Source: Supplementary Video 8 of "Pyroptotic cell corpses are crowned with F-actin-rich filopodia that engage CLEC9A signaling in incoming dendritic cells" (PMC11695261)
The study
The authors trigger inflammasomes in cultured macrophages and other cells, and film or fix them to examine cell structure and actin during pyroptosis, a lytic form of programmed cell death. They also test how dendritic cells respond to the dead cells.

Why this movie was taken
It gives a live three-dimensional view of an adherent primary mouse bone marrow-derived macrophage. The cell was primed with LPS, then given nigericin, which activates the NLRP3 inflammasome; imaging began immediately. Green is PLCδ-PH-GFP, a probe that binds PI(4,5)P2 and labels the plasma membrane. Magenta is SiR-actin, a dye for F-actin added together with nigericin. Single panel: a deconvolved volume rendering from a 3i lattice light-sheet microscope, with nonlinear brightness (gamma 2). The methods give about 12 s per 3D image. The colour bar at the bottom is marked 'Time point' and is not a clock in minutes; the real time per movie frame is not stated. No scale bar is visible.

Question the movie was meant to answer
How do the cell's three-dimensional shape, plasma membrane and F-actin signals change over time after nigericin, and where on the cell?

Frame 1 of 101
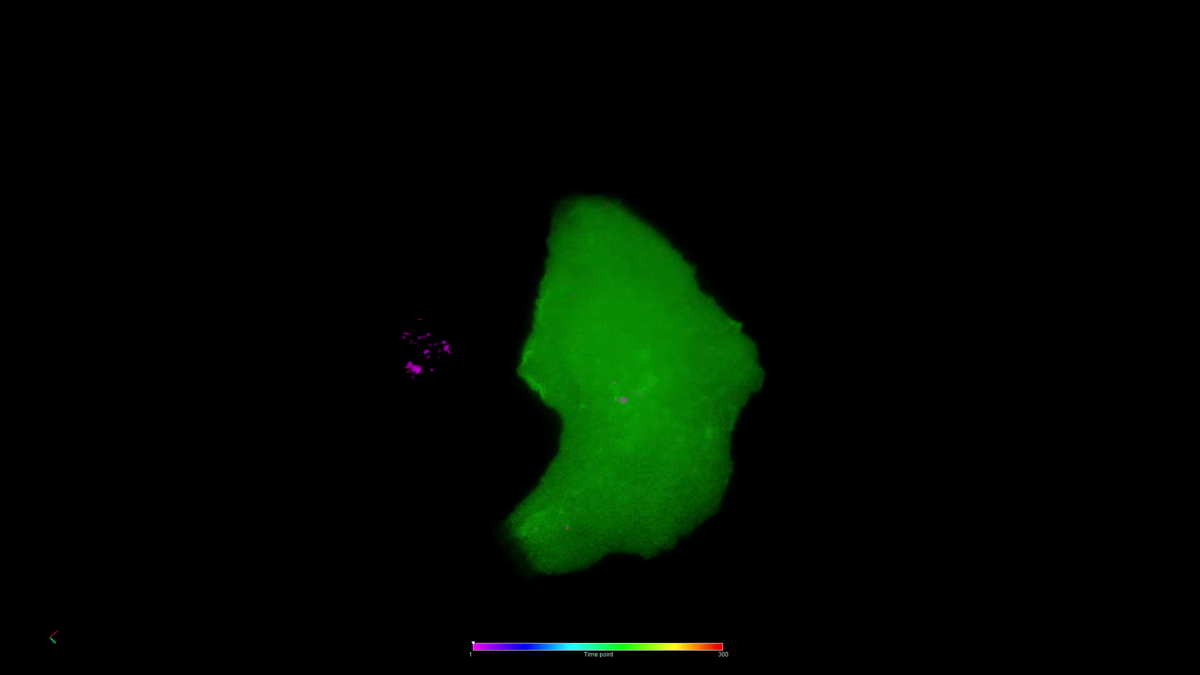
This is an LPS-primed macrophage, spread on its substrate and apparently still intact, at the start of nigericin exposure. Priming raises NLRP3 and pro-IL-1β. Nigericin exchanges potassium for protons, and from other work the resulting K+ loss activates NLRP3, then caspase-1, which cleaves gasdermin D into a fragment that forms plasma membrane pores. Ions and water then move through the pores, and NINJ1 can complete the rupture. What happens meanwhile to the cortex, the actin mesh tied to the membrane partly through PI(4,5)P2, is what the movie can test.

The cell keeps a broad, polarised outline with tapered ends and a concave flank, a shape normally held by adhesions and F-actin. PLCδ-PH-GFP covers the whole cell and is stronger along short stretches of the margin, probably ruffles or folds where membrane is stacked; some probe may also be cytosolic. No large balloon or collapse is visible.

SiR-actin marks only a few puncta over the cell. The dye has only just been added, so this sparse signal probably reflects incomplete loading rather than absent F-actin. A separate SiR-actin cluster beside the cell lacks PH-GFP and may be an unlabelled neighbour or cell remnants.

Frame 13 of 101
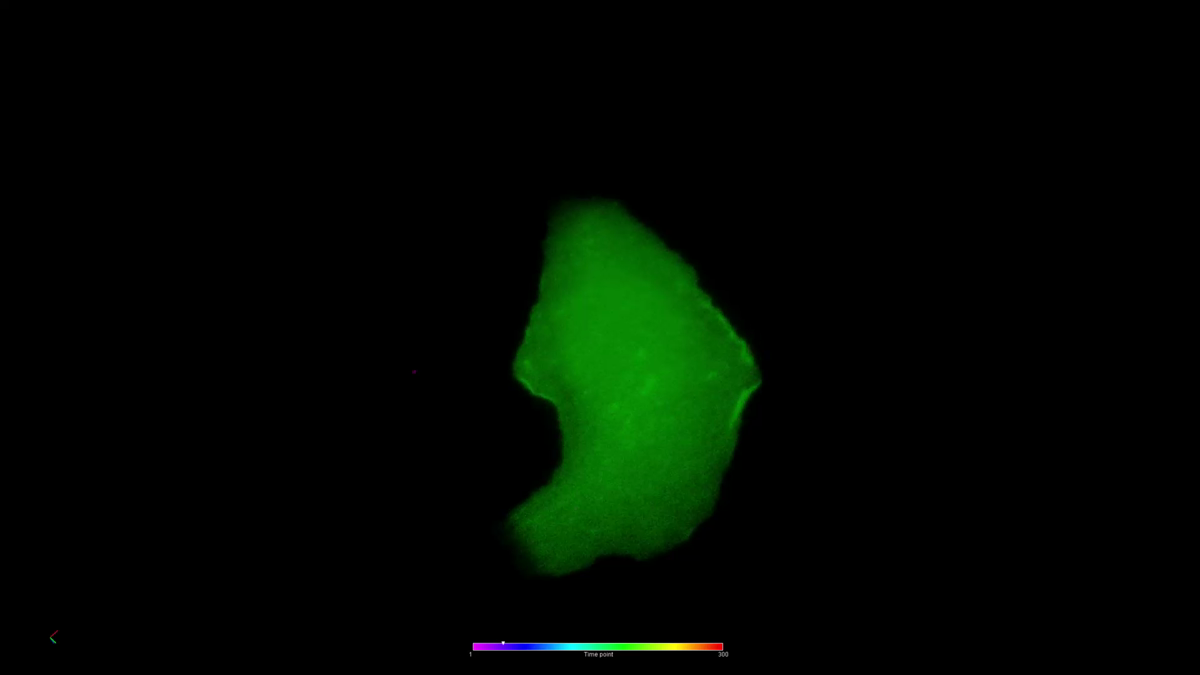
The macrophage is still remodelling its edge and shows no sign of lysis. PLCδ-PH-GFP ridges come and go along the margin, first mainly on the concave-side corner, then on the opposite flank, where long bright folds now meet at a sharpened corner. These are probably ruffles, which need Arp2/3-driven actin assembly and ATP, so the cortex is likely still working even though this dye does not show it. Local retraction could also stack membrane there.

The footprint barely changes, apart from slight retraction of the lower flank. The flanks dim relative to the central body, perhaps because they thin, although slow bleaching would also show first where the cell is thinnest. The cell does not balloon and its PH-GFP signal falls by only about a tenth, which argues against rupture but cannot exclude early gasdermin D pores.

SiR-actin puncta fade together in the cell and the separate cluster, which favours bleaching over actin loss in this cell. No new SiR signal builds up, so the dye still seems to load poorly. Other films from this study also show intact macrophages staying almost unlabelled, so the missing label says little about their F-actin.

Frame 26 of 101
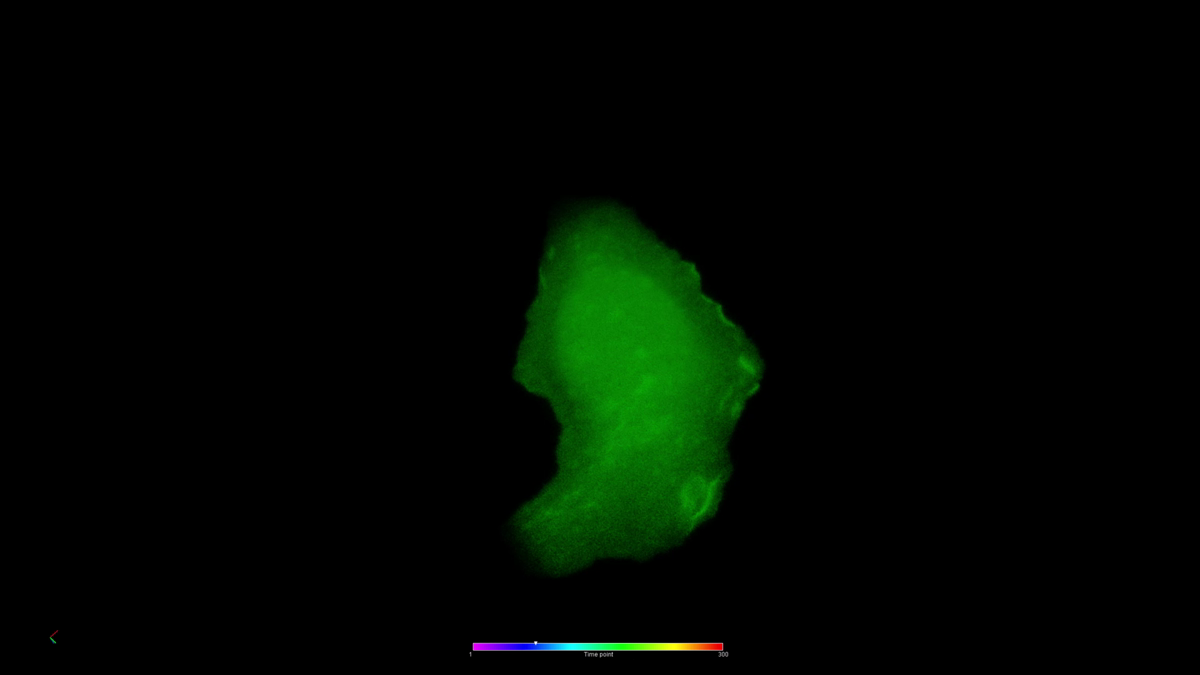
The macrophage is still ruffling vigorously, and some ruffles now curl into what are probably macropinocytic cups. Along the convex flank, PLCδ-PH-GFP folds appear progressively farther from the sharp corner and lie slightly inside the margin. New folds follow at the corner. One fold bends into a loop near the corner, and another, in the lower flank, becomes a nearly closed ring. The ring grows out of a ruffle without bulging beyond the outline, which favours a cup over a pyroptotic balloon, though a vacuole is possible and uptake is not shown.

In other macrophages, Rac- and Arp2/3-driven actin raises such cups, so the cortex probably still has ATP and working signalling here. The concave-side corner quietens, so ruffling is now mainly on one side.

The central body stands out more sharply from the dimmer edges. Total probe signal has declined slowly and steadily since the start, so bleaching of the thin margins may explain much of this; thinning, or probe moving into the cytosol, could add to it. The outline remains stable, without lysis. SiR-actin is no longer detectable, so F-actin must be inferred.

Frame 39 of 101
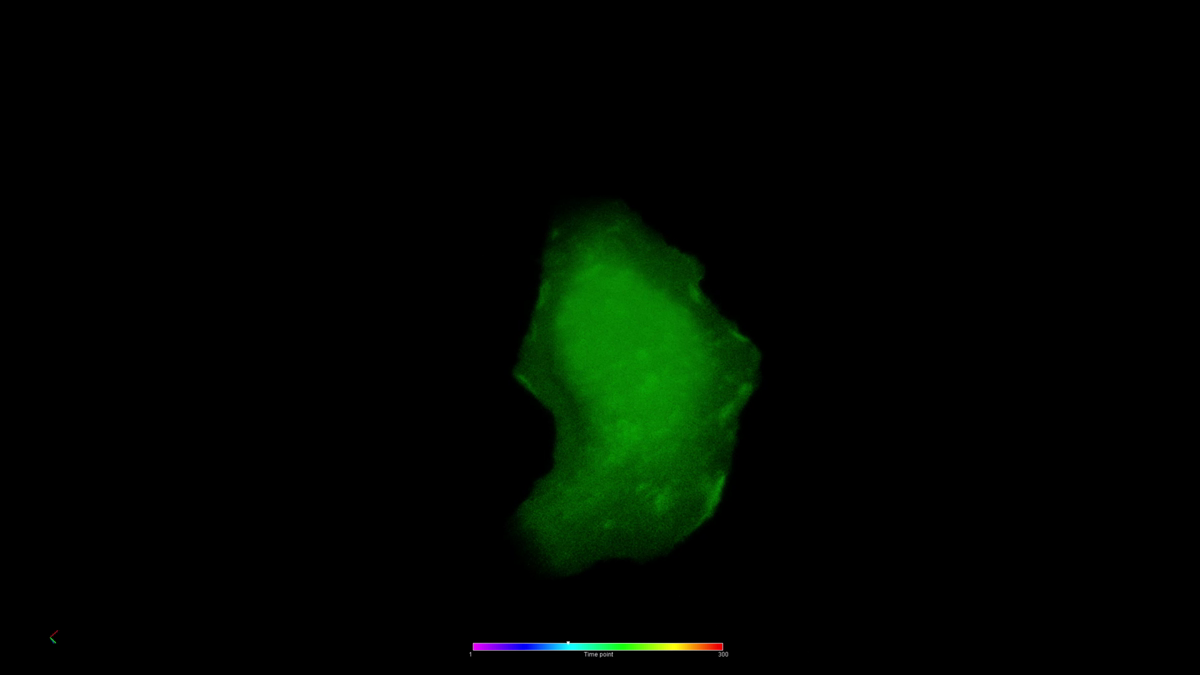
The macrophage keeps cycling membrane through its edge: folds form at the margin, move inward and dissolve while new ones replace them. The ring in the lower flank flattens into streaks rather than persisting as a round vesicle, which weakens the vacuole idea and leaves cup closure unproven. A long PLCδ-PH-GFP fold then runs along that flank. Its inner part drifts toward the cell body and breaks into faint patches, as fresh folds rise at the sharp corner and again on the lower margin. This resembles the rearward travel of dorsal ruffles, probably driven by actin assembly at the edge, retrograde flow and disassembly farther in.

The concave-side corner also ruffles again, briefly making a small loop, so its earlier quietening was only a pause.

The thin periphery dims further against the central body, through thinning, bleaching or probe loss from the membrane. The footprint holds, with no balloon or rupture; without visible SiR-actin, F-actin loss cannot be judged.

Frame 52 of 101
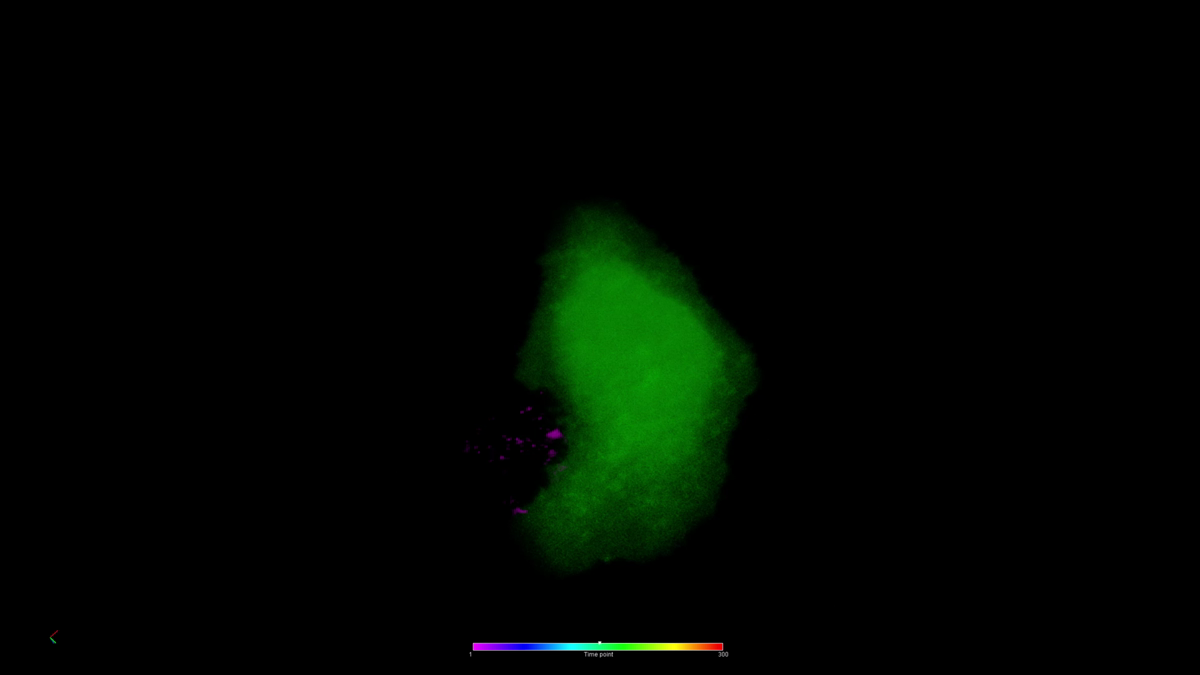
The macrophage stops ruffling, the first clear break in its edge behaviour, and its margin begins to bear fine spikes instead. PLCδ-PH-GFP folds and small loops still ring both sides early on. The concave-side corner then smooths, while the sharp corner and lower flank make last large folds before these vanish by frame 50. In the last two frames the concave edge turns jagged, with short spikes pointing outward, probably early filopodia. Quiet spells before were local; this one involves the whole edge.

In other pyroptotic macrophages, ruffling and mitochondrial activity stop as gasdermin D pores make the membrane permeable, minutes before cytosolic proteins leak (PMC5682879). Pores may therefore be opening here, perhaps with Ca2+ entry and PI(4,5)P2 loss, though nothing in this movie reports them. If the spikes are filopodia, some actin assembly still works, so a complete failure of ATP or actin is less likely. The bright central body widens by about a tenth from frame 44 without brightening. The footprint shrinks only slightly, no balloon forms and GFP is retained, so gross rupture is unlikely.

SiR-actin appears in the concave bay before ruffling ends, first as one patch touching the cell edge, then as puncta scattered outside the PH-GFP outline. The outlying ones probably belong to an unlabelled neighbour or remnants; the patch at the edge could mark this cell.

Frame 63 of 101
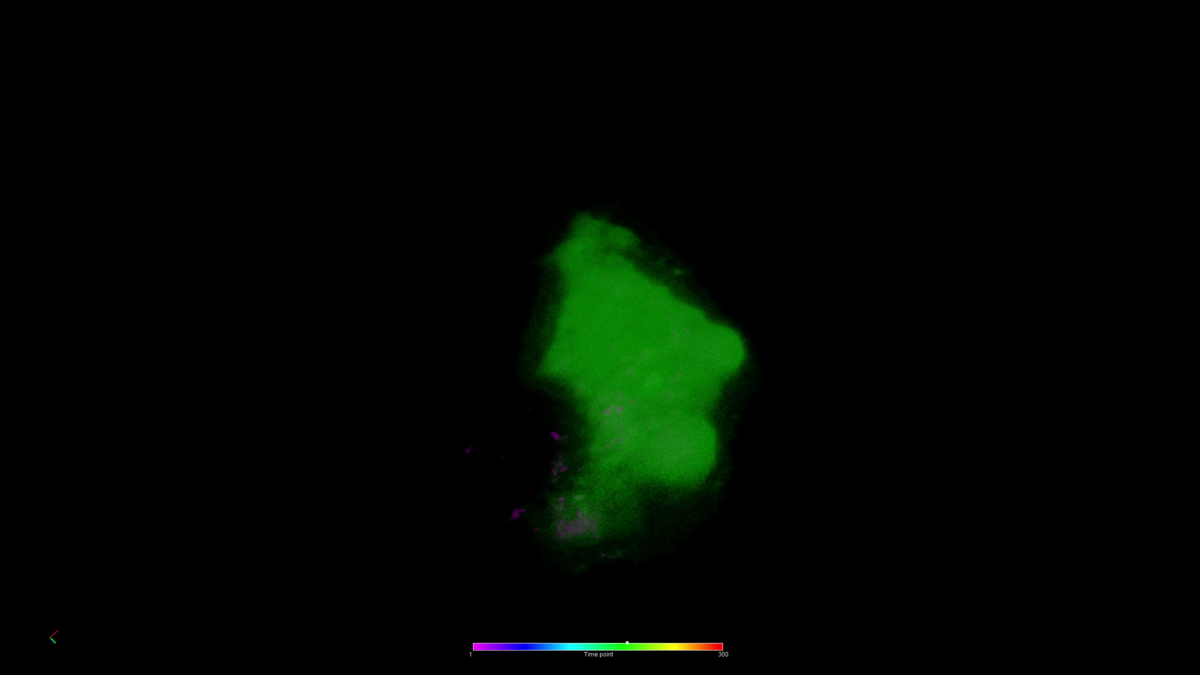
The macrophage now balloons, the first clear pyroptotic shape change here, after a slower phase in which a fringe of spikes forms around it. PLCδ-PH-GFP marks faint spikes radiating from the whole margin. On the concave side they reach past the former edge, so some are probably filopodia pushed outward; others may be retraction fibres left as the body draws in. In other films of this study with the same probes, filopodia also sprout after ruffling ends and before lysis.

The bright, thick body spreads toward the margin, its area growing by about a fifth by frame 56 while total signal stays nearly level. Cytoplasm is therefore being redistributed as the cell rounds up or swells and its thin edge empties. A small gap opens and widens in the lower lobe. Then, within about two movie frames, smooth rounded bulges swell from the sharp corner and lower convex flank, and most of the lower lobe dims.

Water entry through gasdermin D pores probably raises pressure, pushing out membrane where the cortex has weakened or detached; pyroptotic blebbing elsewhere does not need myosin II (PMC6294780). The bulges remain filled with probe, so they have not visibly burst.

SiR-actin appears abruptly, first as specks over the mid-body, then there, in the lower lobe and faintly through both bulges. This diffuse filling fits dye entering a permeabilised cell best; it does not prove new assembly.

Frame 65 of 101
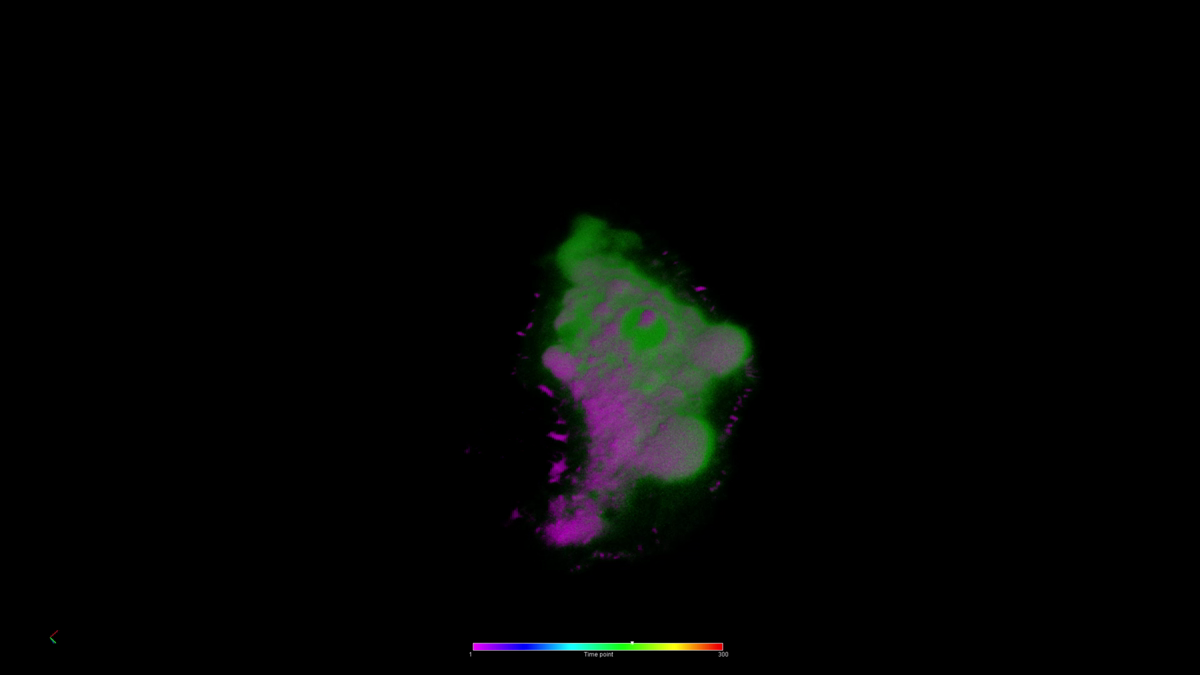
The macrophage has very probably lost its permeability barrier: PLCδ-PH-GFP drops across the cytoplasm, fastest in the lower, concave-side region and last at the upper tip, while SiR-actin signal spreads the same way and into the bulges. Probe escape and dye entry through gasdermin D pores or NINJ1-dependent breaks would explain both, though neither route is identified. A round region, probably the nucleus, keeps its GFP, as expected if nuclear pores slow escape; the SiR spot within it may be nucleolar binding or overlying signal.

The bulges stay round, and a smaller one forms at the concave-side corner, so leakage precedes any visible collapse. GFP persists along their outer rims, suggesting some probe remains on membrane. Their diffuse SiR signal does not establish an actin cortex.

Short SiR-positive rods now line much of the old footprint, where the PH-GFP spikes had formed before the leak. They are therefore probably filopodia, with some retraction fibres, whose F-actin was already assembled and becomes visible as dye gets in. The concave-bay SiR puncta divide into two groups: those touching the edge coincide with rods and brighten, so they probably belong to this cell, while those farther out fade and may belong to a neighbour.

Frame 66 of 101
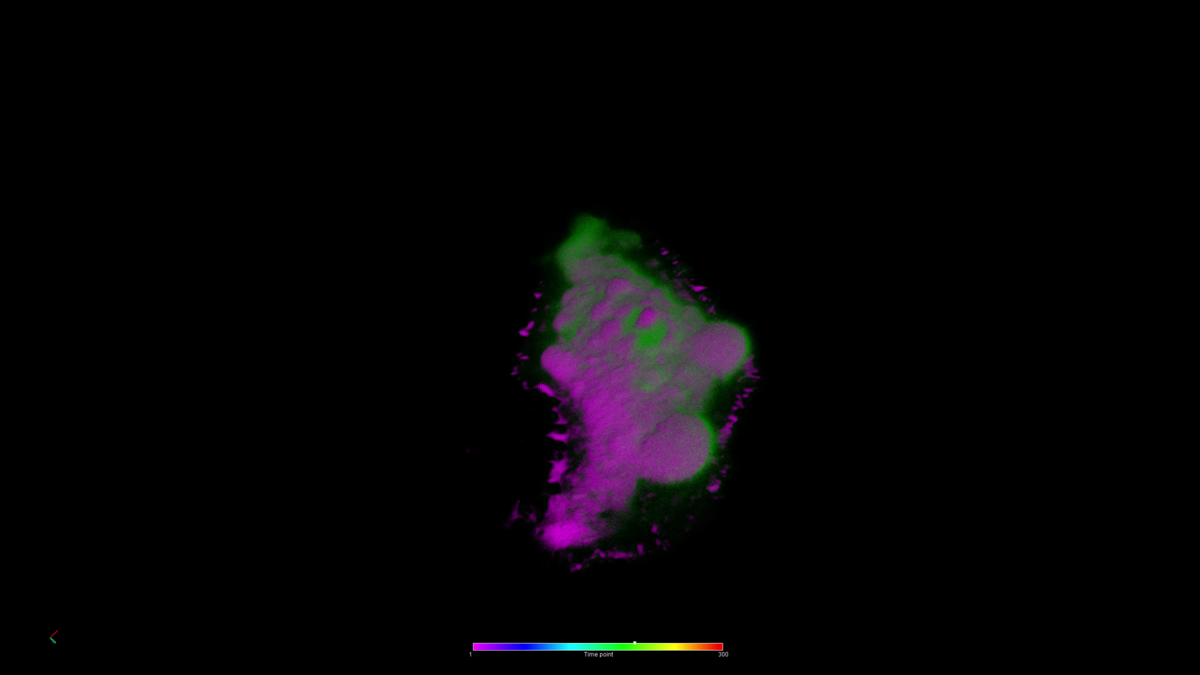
The macrophage is emptying its soluble contents while its shape holds, so the leak now reaches almost the whole cell. PLCδ-PH-GFP gives way to SiR-actin signal from the lower, concave side up through the mid-body, leaving the upper tip as the main holdout. The nucleus, still the brightest GFP compartment within the body, now loses signal too as the SiR spot over it widens, fitting delayed escape through nuclear pores. PH-GFP is probably small enough to pass gasdermin D pores, so its loss does not by itself require NINJ1 rupture.

The bulges barely enlarge, perhaps because leakage relieves the pressure driving them. Their PH-GFP rims thin but persist.

SiR-positive rods brighten and become more numerous around the old footprint, many in unchanged positions. Dye reaching or being retained on filopodial F-actin that formed before the leak, perhaps as drug efflux fails, explains this better than assembly now. The diffuse SiR signal in the body and bulges may include unbound dye, so it does not show an intact cortex.

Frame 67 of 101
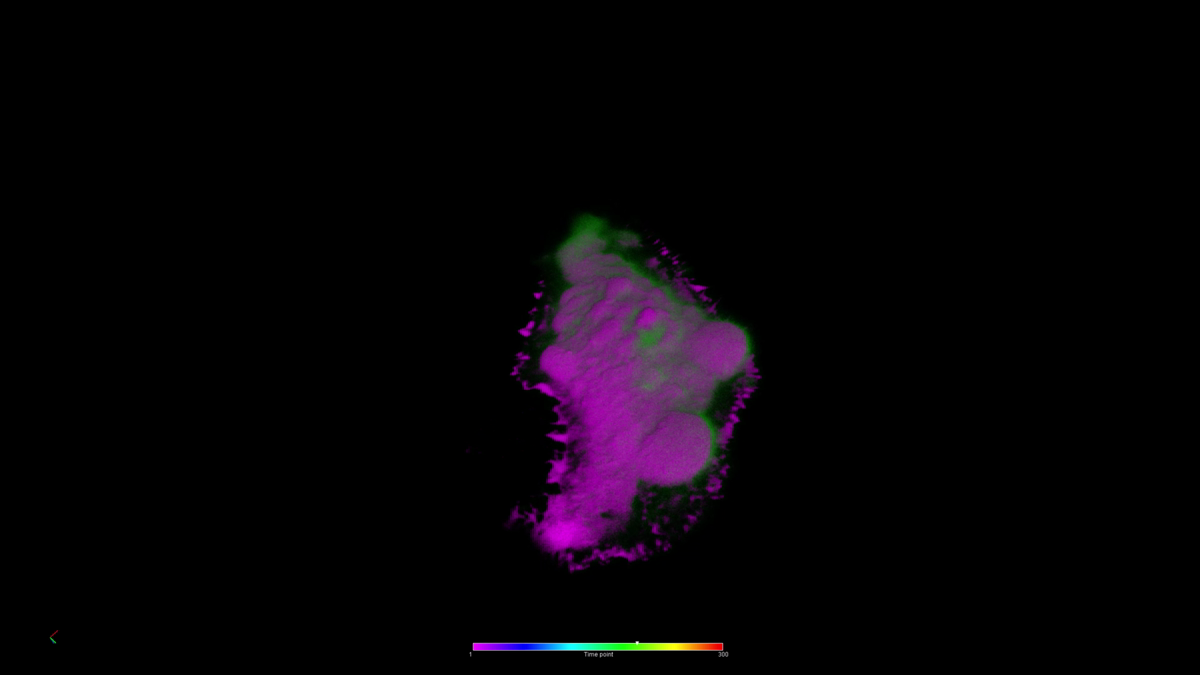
The macrophage's leak now reaches its last holdout: the base of the upper tip shifts from PLCδ-PH-GFP toward SiR-actin signal, leaving GFP mainly at the extreme tip. The nuclear GFP patch shrinks and dims further, so the nucleus is still draining behind the cytoplasm. This graded loss fits escape through many small openings, such as gasdermin D pores, but a local breach on the lower, concave side would also empty the nearest region first, so NINJ1 lesions remain possible.

The bulges keep their size and PH-GFP rims while their interiors lose more probe. They are therefore probably permeable but still membrane-bound, with little net pressure left to inflate them.

New SiR-positive puncta appear within the thin lower convex lobe, where faint PH-GFP persists, as well as along the old edge. This suggests that ventral membrane and its F-actin stayed on the substrate there as the thick cell body drew in. Dye reaching this existing actin remains likelier than new assembly, but cortical F-actin in the body cannot be separated from diffuse signal.

